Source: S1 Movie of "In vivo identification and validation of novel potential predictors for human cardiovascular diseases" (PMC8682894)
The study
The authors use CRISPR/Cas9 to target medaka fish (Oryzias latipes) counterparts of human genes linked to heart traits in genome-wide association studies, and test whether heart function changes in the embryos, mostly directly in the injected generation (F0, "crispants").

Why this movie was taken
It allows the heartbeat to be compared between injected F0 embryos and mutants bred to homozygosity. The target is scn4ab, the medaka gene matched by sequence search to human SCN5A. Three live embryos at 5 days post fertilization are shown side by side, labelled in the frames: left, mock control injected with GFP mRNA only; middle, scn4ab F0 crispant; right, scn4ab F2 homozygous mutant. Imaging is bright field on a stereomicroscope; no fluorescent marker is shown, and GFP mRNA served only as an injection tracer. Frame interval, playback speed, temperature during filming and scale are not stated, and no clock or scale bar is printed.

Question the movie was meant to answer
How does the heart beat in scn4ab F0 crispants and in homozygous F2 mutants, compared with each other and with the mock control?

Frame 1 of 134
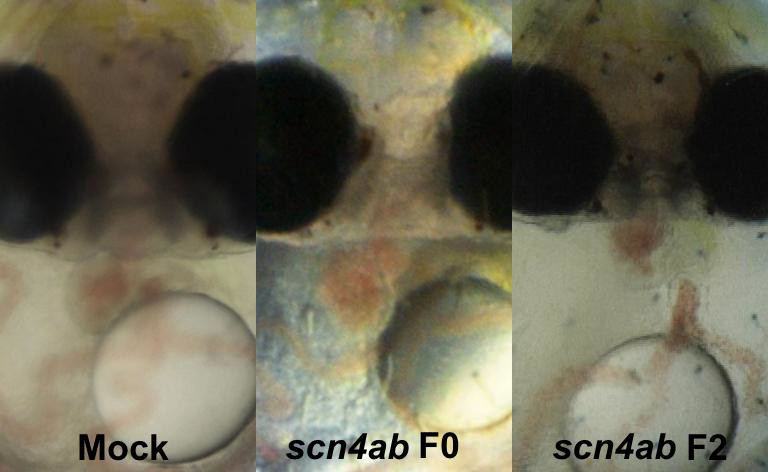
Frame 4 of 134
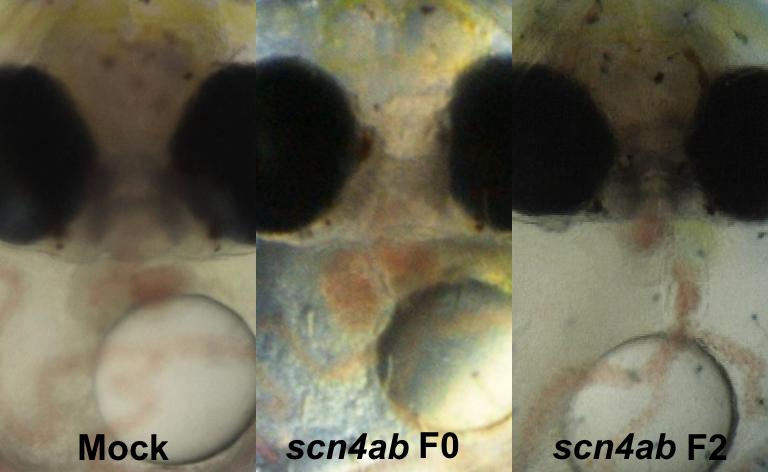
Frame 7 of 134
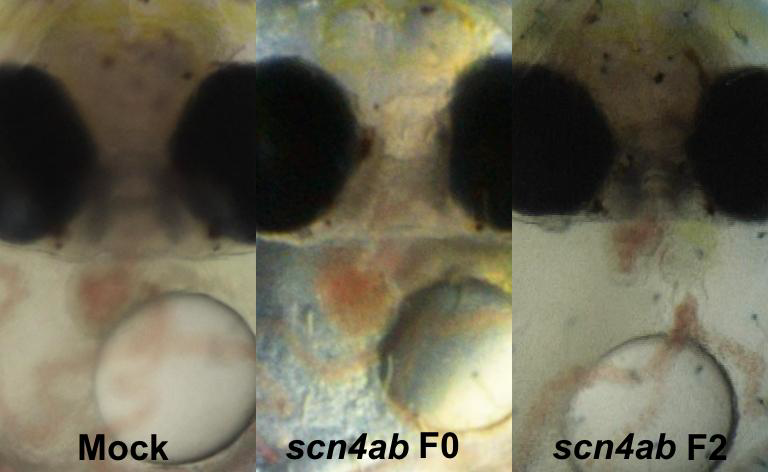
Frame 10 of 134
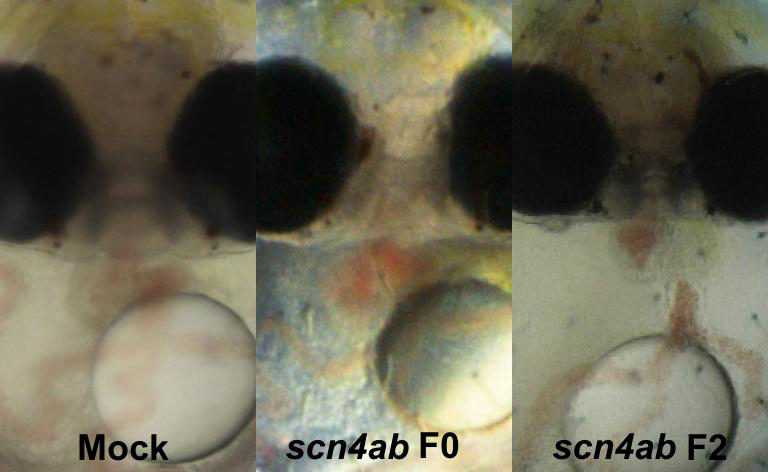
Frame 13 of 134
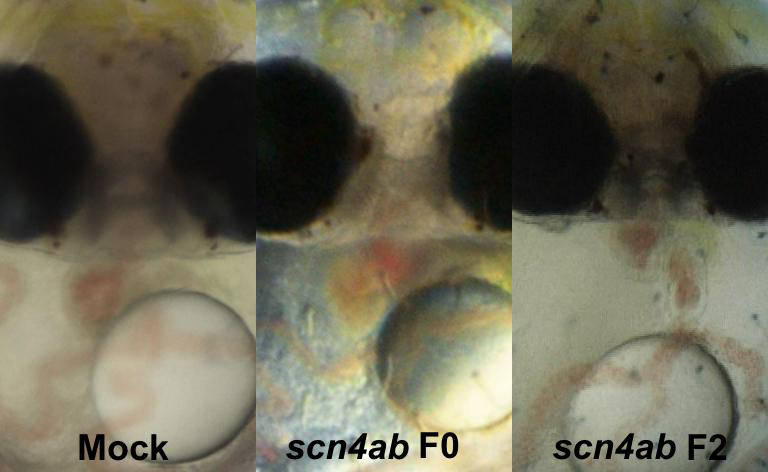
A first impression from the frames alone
Oil droplet acts as a mechanical readout and shows no visible partial beat on the skipped cycle. Frames: the kymograph edge next to the F0 heart climbs toward the heart once per 13.2 frames, over about five or six frames, then drops back almost at once. Between these excursions it stays flat for about half the cycle, spanning the skipped ventricular beat. Inference: the shrinking ventricle probably draws neighbouring yolk toward it and the next filling releases it. A flat edge on the skipped beat argues against a weak but real contraction, which blood density alone could miss. The gradual pull and abrupt release are also unexplained; fast refilling from an already packed atrium is one possible cause.

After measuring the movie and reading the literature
Full heart dents the yolk's oil droplet
In one fish embryo whose ventricle beats only every second time, the full ventricle dents the neighbouring oil droplet, the dent vanishes when the ventricle squeezes, and it shows no clear sign of a weak extra squeeze on the skipped beat.

What is missing comes first: nothing here measures pressure, calcium, voltage or depth, so the force and any electrical silence are inferred. The evidence is one 2:1 embryo, with support from one severe-block embryo.

In the scn4ab F0 embryo the ventricle lies against the yolk's oil droplet. The first reader saw the droplet edge move once per 13.2 frames, stay flat through the skipped beat, and took this as the shrinking ventricle pulling yolk toward it.

The motion is real. The heart-facing rim made one 5 px excursion in 10 of 10 cycles while the head moved less than 0.1 px. The atrium emptied twice per cycle in 9 of 9 complete cycles. The rim tracked the ventricle's opposite wall (r = 0.92).

The direction of the force was read the wrong way round. With the ventricle contracted, the rim lies on the circle set by the rest of the droplet; with it full, the rim is about 4 px inside, 10 of 10 cycles each. The full ventricle dents the droplet and contraction lets it round up. Some optical overlap cannot be excluded.

The skipped beat shows no clear contraction here. The plateau lasts about a third of the cycle, not half, and departs outward by 1-4.5% of a beat. A regression for a second beat leaned positive, 4.6 ± 2.2%, in 9 of 10 cycles, but gave up to 10% at unrelated delays, so it is bias-limited: below about 10% cannot be decided. Contraction elsewhere is untested.

The quick return is explained by timing. It coincides with the atrial emptying that draws no ventricular response; the next one deepens the dent (10 of 10) and contraction follows. Two atrial strokes appear to fill the ventricle for each ejection. The asymmetry is modest: 2.2 frames rising, 1.6 falling.

The second movie agrees with reservations. The rim rebounds at 2 of 2 ventricular contractions, and moved away at 15 of 17 blocked atrial strokes while ventricular area grew at 17 of 17. Against a simple volume readout, the rim moves further away as contraction starts, and correlates with area at only 0.67. The mock droplet moves at its own heart rate; F2 is no test.

The paper reports the 2:1 rhythm and plots chamber and mean rates, not droplet motion or filling; a referee noted that block judged by eye needs more. Injected oil droplets are established stress sensors. What remains new is the natural droplet as a readout: a modest mechanical confirmation of a reported block.

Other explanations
1. Ventricle pulls the droplet (first reader): rim reaches but does not exceed its rest circle, 10 of 10 cycles, within 1-1.6 px fit error. ~8%.
2. Optical: ventricle overlapping or refracting the rim. FOR: the ventricle abuts the rim and frames 5 and 13 show colour fringes. AGAINST: green channel agrees; in S2 the far rim also shifts. Not separately tested in S1. Sole cause ~8%, partial contribution possible.
3. Body or stage motion: F0 head SD <0.07 px against 5 px. <1%. The mock head does sway (about ±2.6 px, different period) and this was regressed out.
4. Atrium drives the droplet: atrium beats twice per excursion (9 of 9 cycles). It contributes the dip and, by filling, the return. Sole cause <3%.
5. Weak beat on the skipped cycle: the regression leans positive in 9 of 10 cycles but is no larger than at unrelated delays; direct plateau departures are at most 4.5%. Small local beat (<10%) ~10%; larger <2%. Contraction elsewhere in the ventricle is untested.
6. Duplicated or spliced frames: none identical in S1; S2 repeats each image three times.

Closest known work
Nearest: PMC8682894 (source, opened): same movies, 2:1 block as chamber rates. Left as new: the droplet's dent as a readout, the limit on a partial beat, and the stepwise filling seen in the images.
PMC7005164 (opened, passages): drug-induced 2:1 AV block in medaka and zebrafish by bright-field heart pixels; droplet not used in the passages read.
PMC11630063 (opened, passages; FEHAT): finds medaka hearts by periodic pixel change and calls the heart usually the only moving organ; the rim here also moves at heart rate.
PMC12785441 (opened, passages): zebrafish 2:1 and higher AV block with ventricular volumes; stroke volume unchanged.
PMC12325631 (opened, passages): injected oil microdroplets as deformable stress sensors in embryos; same principle, but calibrated droplets and slow tissue stress.
PMC3936829 (opened; the search words gave no relevant passage).
Nine searches found no natural oil droplet used as a heartbeat readout; PMC titles and abstracts only.

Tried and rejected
Left-rim rays near 180 degrees dropped: tracking jumped to a bright line inside the droplet (SD 6.7 px). F2 droplet tracking rejected: no ventricular contact, blood over the rim, drift. S2 redness spectrum unusable: few ventricular beats, tripled frames. First circle fit pooled over all phases replaced by a fit at systole. The half-cycle regression was demoted after trying other delays. In S2, atrial emptying steps next to the two contractions were not counted as blocked strokes. No bpm given: frame interval unknown.

